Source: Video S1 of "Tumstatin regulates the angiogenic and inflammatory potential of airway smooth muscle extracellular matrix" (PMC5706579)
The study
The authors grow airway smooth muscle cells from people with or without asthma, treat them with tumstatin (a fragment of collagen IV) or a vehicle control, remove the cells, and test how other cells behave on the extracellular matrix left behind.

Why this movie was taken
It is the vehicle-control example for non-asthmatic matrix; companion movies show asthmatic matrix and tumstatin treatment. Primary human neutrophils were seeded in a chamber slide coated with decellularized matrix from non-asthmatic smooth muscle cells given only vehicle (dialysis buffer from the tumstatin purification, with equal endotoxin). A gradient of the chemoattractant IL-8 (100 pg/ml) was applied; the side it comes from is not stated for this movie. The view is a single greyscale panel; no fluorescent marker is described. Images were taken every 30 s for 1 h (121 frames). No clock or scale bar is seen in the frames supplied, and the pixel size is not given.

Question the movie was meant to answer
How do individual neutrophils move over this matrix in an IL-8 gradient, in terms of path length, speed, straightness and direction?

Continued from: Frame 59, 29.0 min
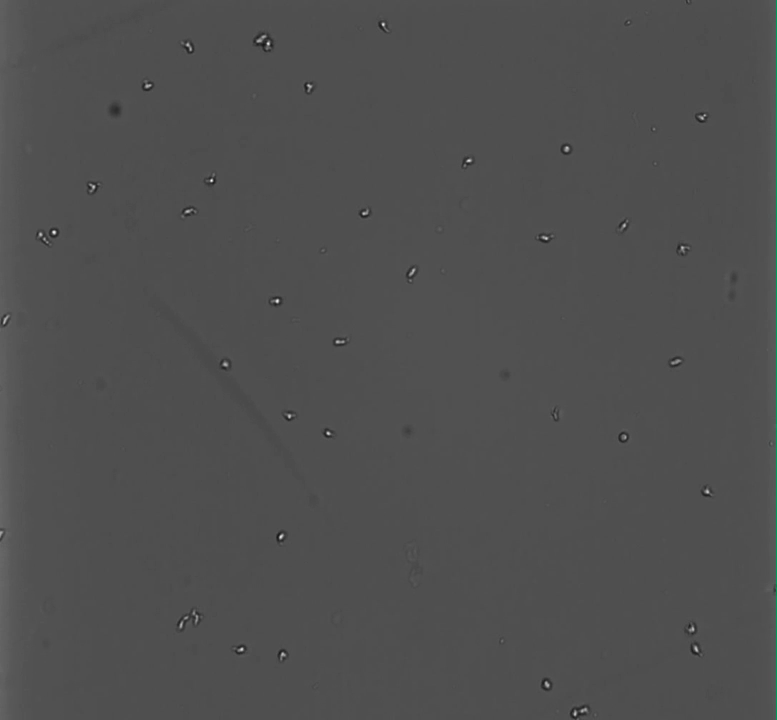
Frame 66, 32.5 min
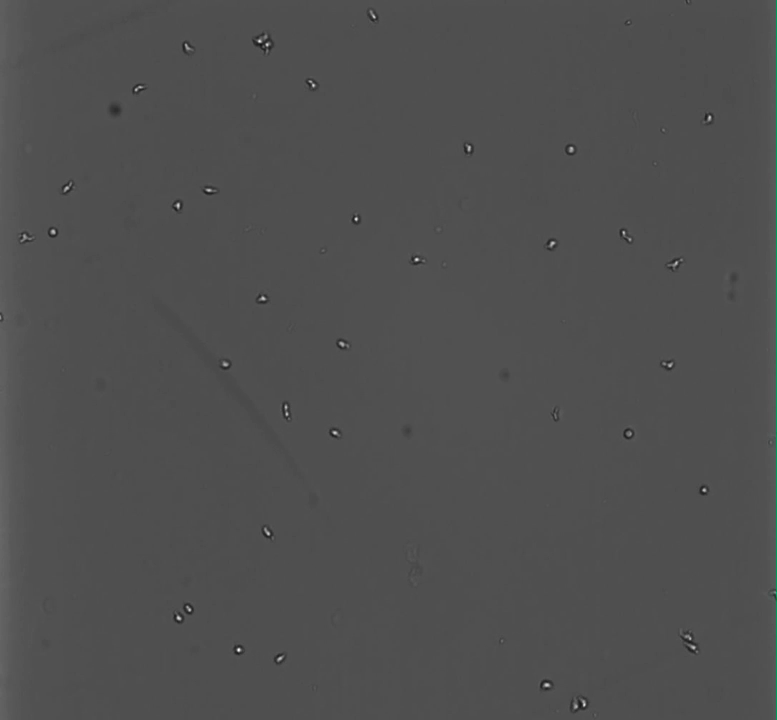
The neutrophils on the left keep crawling left, while the wider agreement seen at 29.0 min breaks up on the right. The fastest left-hand cell gains nearly two cell lengths: it nearly pauses as it compacts by 30.0 min, then elongates, branches at 31.5 and stretches again. Polarity evidently survives compaction, probably through myosin-driven rear retraction followed by a new Rac-driven front. The far-left cell moves clear of its unmoving round neighbour, further weakening the case for LTB4 recruitment.

On the right, two cells move left, but others move down or edge right, so the broader lean was partly transient and a shared IL-8 cue again looks weaker.

In the lower-right pair, the upper cell extends down to its neighbour by 30.0–31.0 min and the two remain close. The bottom-left pair instead contracts into two compact bodies with a small gap, both shifted up and left. Several others repolarise with little gain; one near the right edge rounds up by 32.0. The thin cell is fixed.

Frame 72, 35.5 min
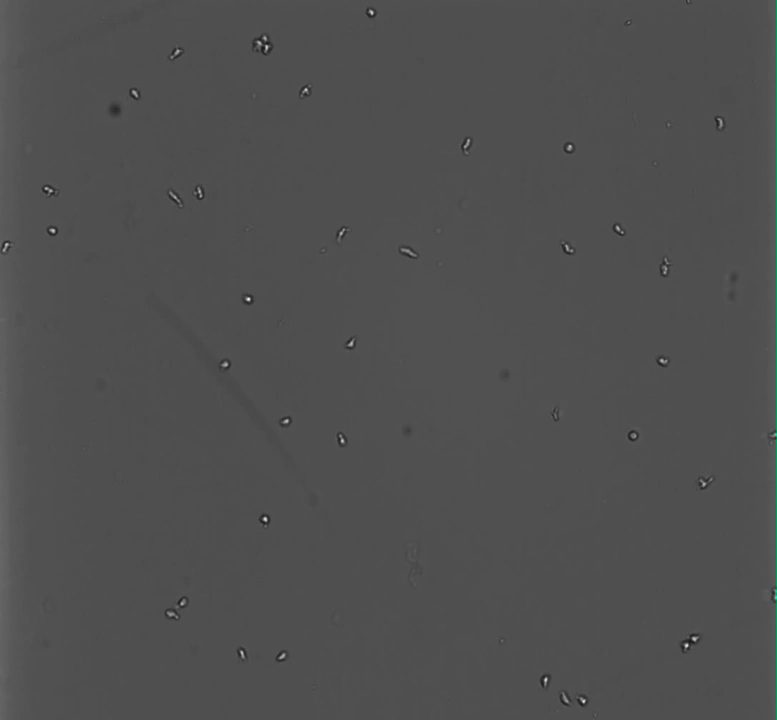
The neutrophils again lean left as a group, with the most consistent runs among the left-hand cells. The far-left cell crawls more than a cell length away from its unmoving round neighbour, and the cell above it gains about as much, compacting by 33.5 min, forking at 34.0 and compacting again by 35.0. Heading survives each cycle, so front-rear polarity probably outlasts individual actin fronts.

Two right-hand cells also shift left, but another moves right by about a cell length, as does one near the top right. Upper-left cells drift down while lower ones move up, so any shared cue acts weakly, and IL-8 guidance remains only plausible.

The pair at the bottom edge separates from about 34.5 min as one member moves up and left, another brief contact. A compact cell near the right edge elongates by 33.5 and becomes three-armed by 35.5 with little gain, so its rounding was a pause. A left-hand cell bends and swings its axis without travelling far. The clump and thin cell stay put.

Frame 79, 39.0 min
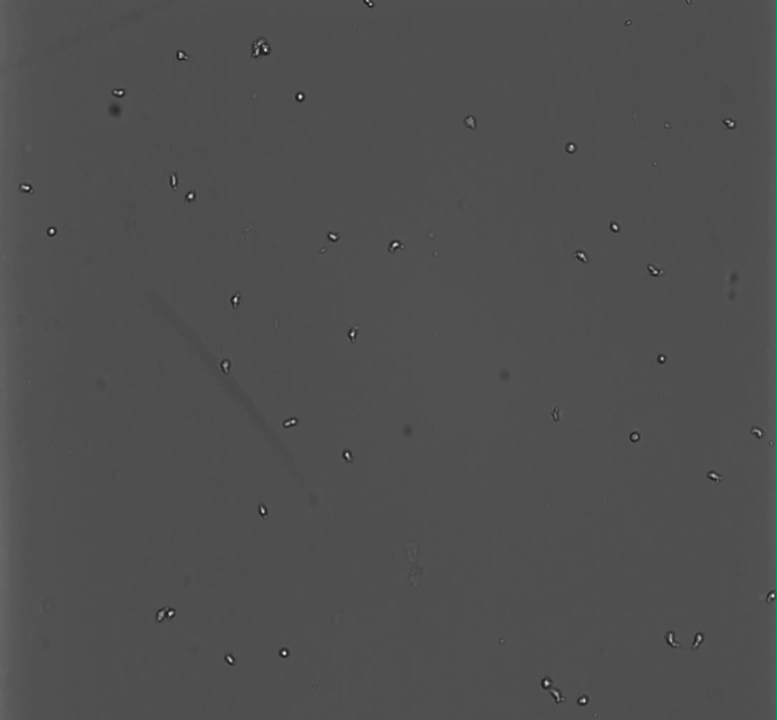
The neutrophils continue their weak leftward lean, but contacts break and form around it without redirecting most cells. The lower-right pair comes apart from about 37.0 min as its left member branches, extends and crawls about a cell length left by 39.0 min. At the bottom edge, the cell that had left one neighbour keeps going up and left until it meets another at 38.5–39.0. Neither event requires LTB4 attraction; a mover leaving one neighbour and bumping into the next would suffice.

In the left group, the cell above the unmoving round one gains over a cell length leftward, branching and compacting on the way. Of two adjacent elongated cells there, one moves up while the other approaches, turns down and compacts, so close neighbours still choose different headings.

An upper-central cell advances more than a cell length up, then broadens by 38.5–39.0, probably as its actin front widens. Three right-hand cells move right and two left, so IL-8 guidance remains unproven. Two others round up, pausing.

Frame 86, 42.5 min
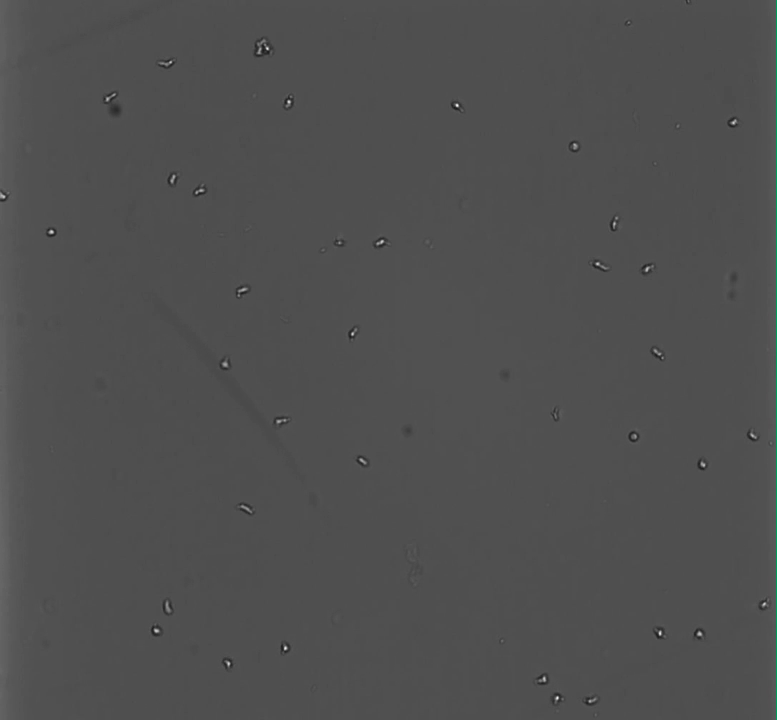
The neutrophils keep their leftward lean, but individual headings remain largely independent. The far-left cell barely advances until 40.0 min, then crawls to the edge of the field, gaining well over a cell length in the interval. Others gain about a cell length or more left or up and left, in the lower-left group, upper centre and right side. Against them, a right-hand cell compacts, re-extends and moves over a cell length right and down, and a lower-central cell travels similarly. Headings persist through compaction in either direction, so IL-8 guidance looks at most like a weak bias on self-sustained polarity.

The bottom-left pair separates between 40.0 and 41.0 min, one cell moving down while the other edges up and stretches, another reversible contact.

A small compact right-hand cell elongates at about 40.0, rounds by 41.0 and stretches again from 42.0 with little gain, probably as a front collapses and re-forms. A central cell swings sideways at 41.0, then back upright, without travelling. The thin cell and far-left round cell stay fixed.

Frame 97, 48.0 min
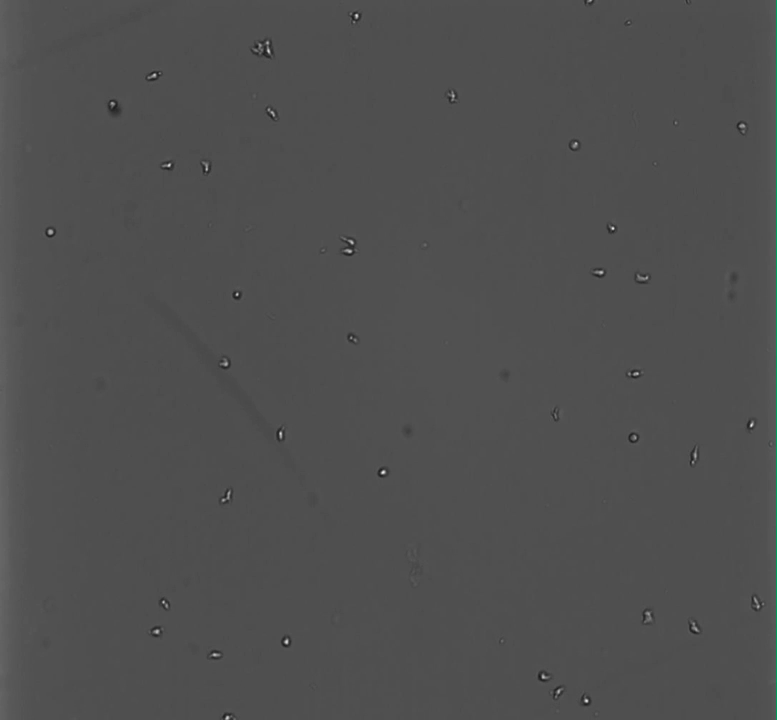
The neutrophils keep their weak leftward lean, and new contacts again form because one cell travels. In the centre, a cell crawls left by about two cell lengths while its neighbour edges right; they meet at 47.0–47.5 min and lie side by side by 48.0. The neighbour was close to its path, so LTB4 attraction is possible but unnecessary.

In the left group, an elongated cell stretches to its longest by 45.0 min, then shortens by 46.0 with its body shifted up. A right-hand cell does likewise, long at 46.0 and short by 47.0, gaining nearly two cell lengths left and down over the whole interval. Actin probably extends the front faster than myosin II frees the rear, so adhesion there may briefly limit speed.

Upper-left movers head down and left, lower-right ones mainly up and left, while a lower-central cell goes right and down. Only the leftward component is widely shared, so IL-8 guidance remains unproven. A left-central cell rounds by 43.5 min and stalls; the far-left round cell and thin cell stay fixed.

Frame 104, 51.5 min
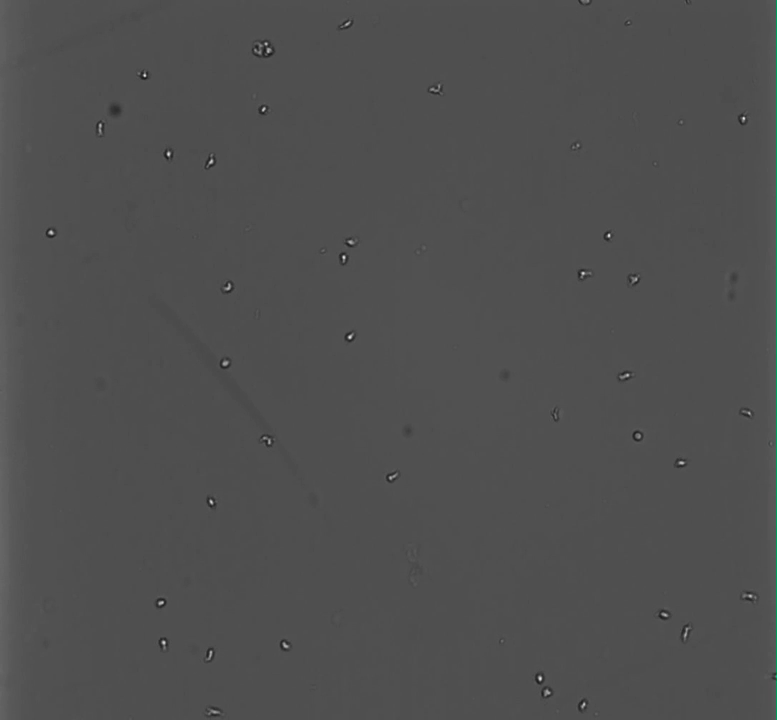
The neutrophils keep their leftward lean, now including most right-hand movers: one stretches left by 50.0 min, then draws its rear up by 51.0, gaining nearly a cell length. Others gain similar distances left in the upper centre and lower left. This renewed agreement makes a shared IL-8 cue somewhat more plausible, although lower-central and lower-right cells still go right and two left-hand neighbours edge up.

At top left, a compact cell elongates by 50.0, crawls down and left, then shortens, probably as myosin II frees its rear. A compact cell left of centre instead moves under a cell length before becoming lobed. The central pair stays together until about 51.0, then opens a small gap, another reversible contact.

An upper-right round cell that had never polarised collapses between 48.0 and 48.5 min, leaving a smaller, faint, two-lobed remnant in place. Sudden lysis fits best, possibly leaving nuclear lobes behind: flattening should widen the footprint, whereas it nearly halves, and simple detachment should leave nothing. No viability dye confirms this. The clump rounds into distinct bodies without dispersing.

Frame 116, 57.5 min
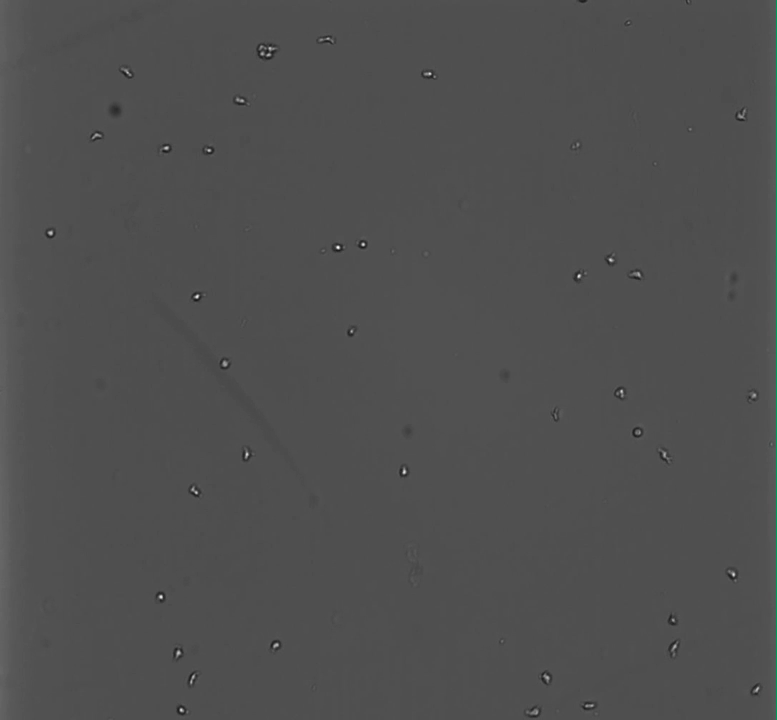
The neutrophils keep their leftward lean, with the largest gains of about two cell lengths in the lower left and left centre. A bottom-edge cell covers that distance steadily, and a left-central cell rounds at 52.5 min, stretches by 54.5–56.5 and compacts again equally far to the left. Direction again survives compaction, probably because front-rear polarity persists while myosin II draws up the rear. Others move left near the top and right edges, but one lower-left cell goes right and down, a lower-central one right and up, and two on the right mainly down, so IL-8 guidance remains unproven.

The central pair touches again at about 54.5–56.5 min, then both cells round and part by 57.5; two lower-right cells also converge and separate. Contacts remain reversible, with no evident clustering.

A central cell stretches left-right at 53.5–54.5, bends, then rounds by 56.5 with almost no gain, probably a front that failed to anchor. The faint upper-right remnant neither recovers nor crawls, favouring death or loss of the cell over brief flattening.

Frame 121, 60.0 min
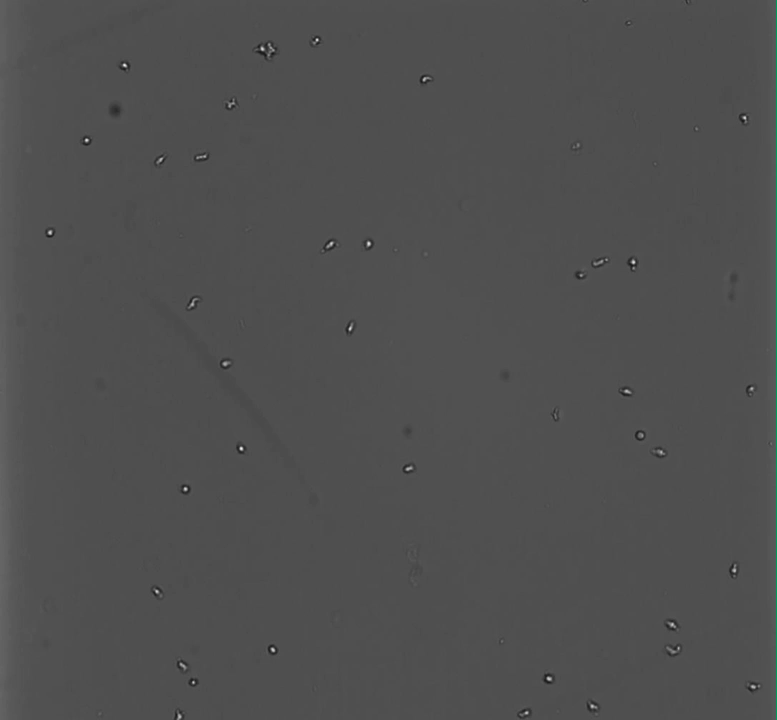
The neutrophils end the hour still polarising and re-polarising, but in this interval none clearly gains more than a cell length. About half to three-quarters of a cell length is typical of the better movers, and these lean left mainly in the upper-left group and upper centre. The central pair separates further as its members extend and move in opposite directions, so even close neighbours with nearly the same IL-8 exposure choose different headings.

In the upper-right trio, one cell turns upright by 58.5 min and shifts up, while the middle one stretches left and nearly reaches its compact neighbour by 60.0. At lower left, a cell stretches by 58.5, then shortens lower down, probably as myosin II draws up its rear. A left-central cell stays compact until 59.0 before elongating. The clump extends arms without dispersing; the thin cell and far-left round cell stay fixed.

Over the hour, this matrix supports interrupted crawling by most cells. Single paths wander, yet 23 of 29 well-tracked movers end further left, with up and down evenly split. Headings therefore look largely self-sustained but share a modest leftward bias; whether that is IL-8 guidance needs the source side.

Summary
Human neutrophils crawl over this matrix by repeated polarisation. In neutrophils generally, Rac-driven actin extends the front, integrins grip and myosin II draws up the rear, with IL-8 biasing where fronts form. None of these molecules is labelled here. Most cells are already polarised or irregular at 0 min, then mainly reshape in place until about 3.5 min. By 8.0 min several have travelled one to two cell lengths. Thereafter they stretch, branch, round up and stretch again, and the best movers keep their heading through these cycles, so polarity probably outlasts individual fronts. A leftward lean appears by 8.0 min and persists to the end. It is steadiest among left-hand cells and comes and goes on the right, while an early upward component fades after about 20 min. Contacts form and dissolve without obvious recruitment. A clump and a far-left round cell barely travel, and a thin profile never moves or reshapes, so it may be a remnant rather than a live cell. Crawling continues at 60.0 min. An upper-right round cell collapses to a small faint remnant at 48.0–48.5 min, probably by lysis.

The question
The movie answers this largely in relative terms. Most neutrophils crawl slowly, typically one cell length per six minutes, or about ten cell lengths of smoothed path in the hour; healthy human neutrophils in fMLP microchannels average 18 µm/min, over a cell length per minute (PMC2912851). Straightness varies widely: net distance is about half of path length in the median mover, from 0.2 to 0.9. The straightest left-hand cell leaves the field by about 43 min; a central cell travels left and a lower cell up and left, each roughly ten cell lengths. Of 29 well-tracked movers, 23 end further left, while up and down balance, so a horizontal bias is more than chance scatter would readily give. Still, a lower-central cell heads right and down from 24.0 to 60.0 min, and an upper-right cell moves right. The thin profile excludes stage drift. IL-8 guidance is plausible but unproven because the source side is unstated; the three companion movies lean left too, as a shared source side or another shared chamber asymmetry would produce. Absolute speed needs a pixel size, and matrix or tumstatin effects need replicate comparisons.

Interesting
First, neutrophils keep a heading through rounding and branching (left-hand cells, 29.0–35.5 min), even in opposite directions. Polarity memory could dominate a weak IL-8 cue. I am fairly confident of the behaviour, less of the cause. Test it with Rac and myosin reporters, comparing uniform, absent and reversed IL-8.

Second, a cell slightly left of centre follows about five cell lengths of path from 24.0 to 60.0 min while changing shape, never strays much more than a cell length, and ends almost where it began. Protrusion and travel can therefore uncouple. Local matrix adhesion or weak traction could explain this. The lack of net travel is clear; its cause is not. Test it with matrix staining, traction imaging and Mac-1 blockade.

Third, round cells behave differently. One on the right shifts right by about two and a half cell diameters over the hour, against the general lean. One left of centre glides up and left until about 20 min, then stops for the remaining 40 min, still round. Opposite directions argue against one common flow, so slow crawling with unresolved fronts or local differences in attachment are possible; confidence is low. Tracer beads, adhesion imaging and a viability dye would distinguish these.

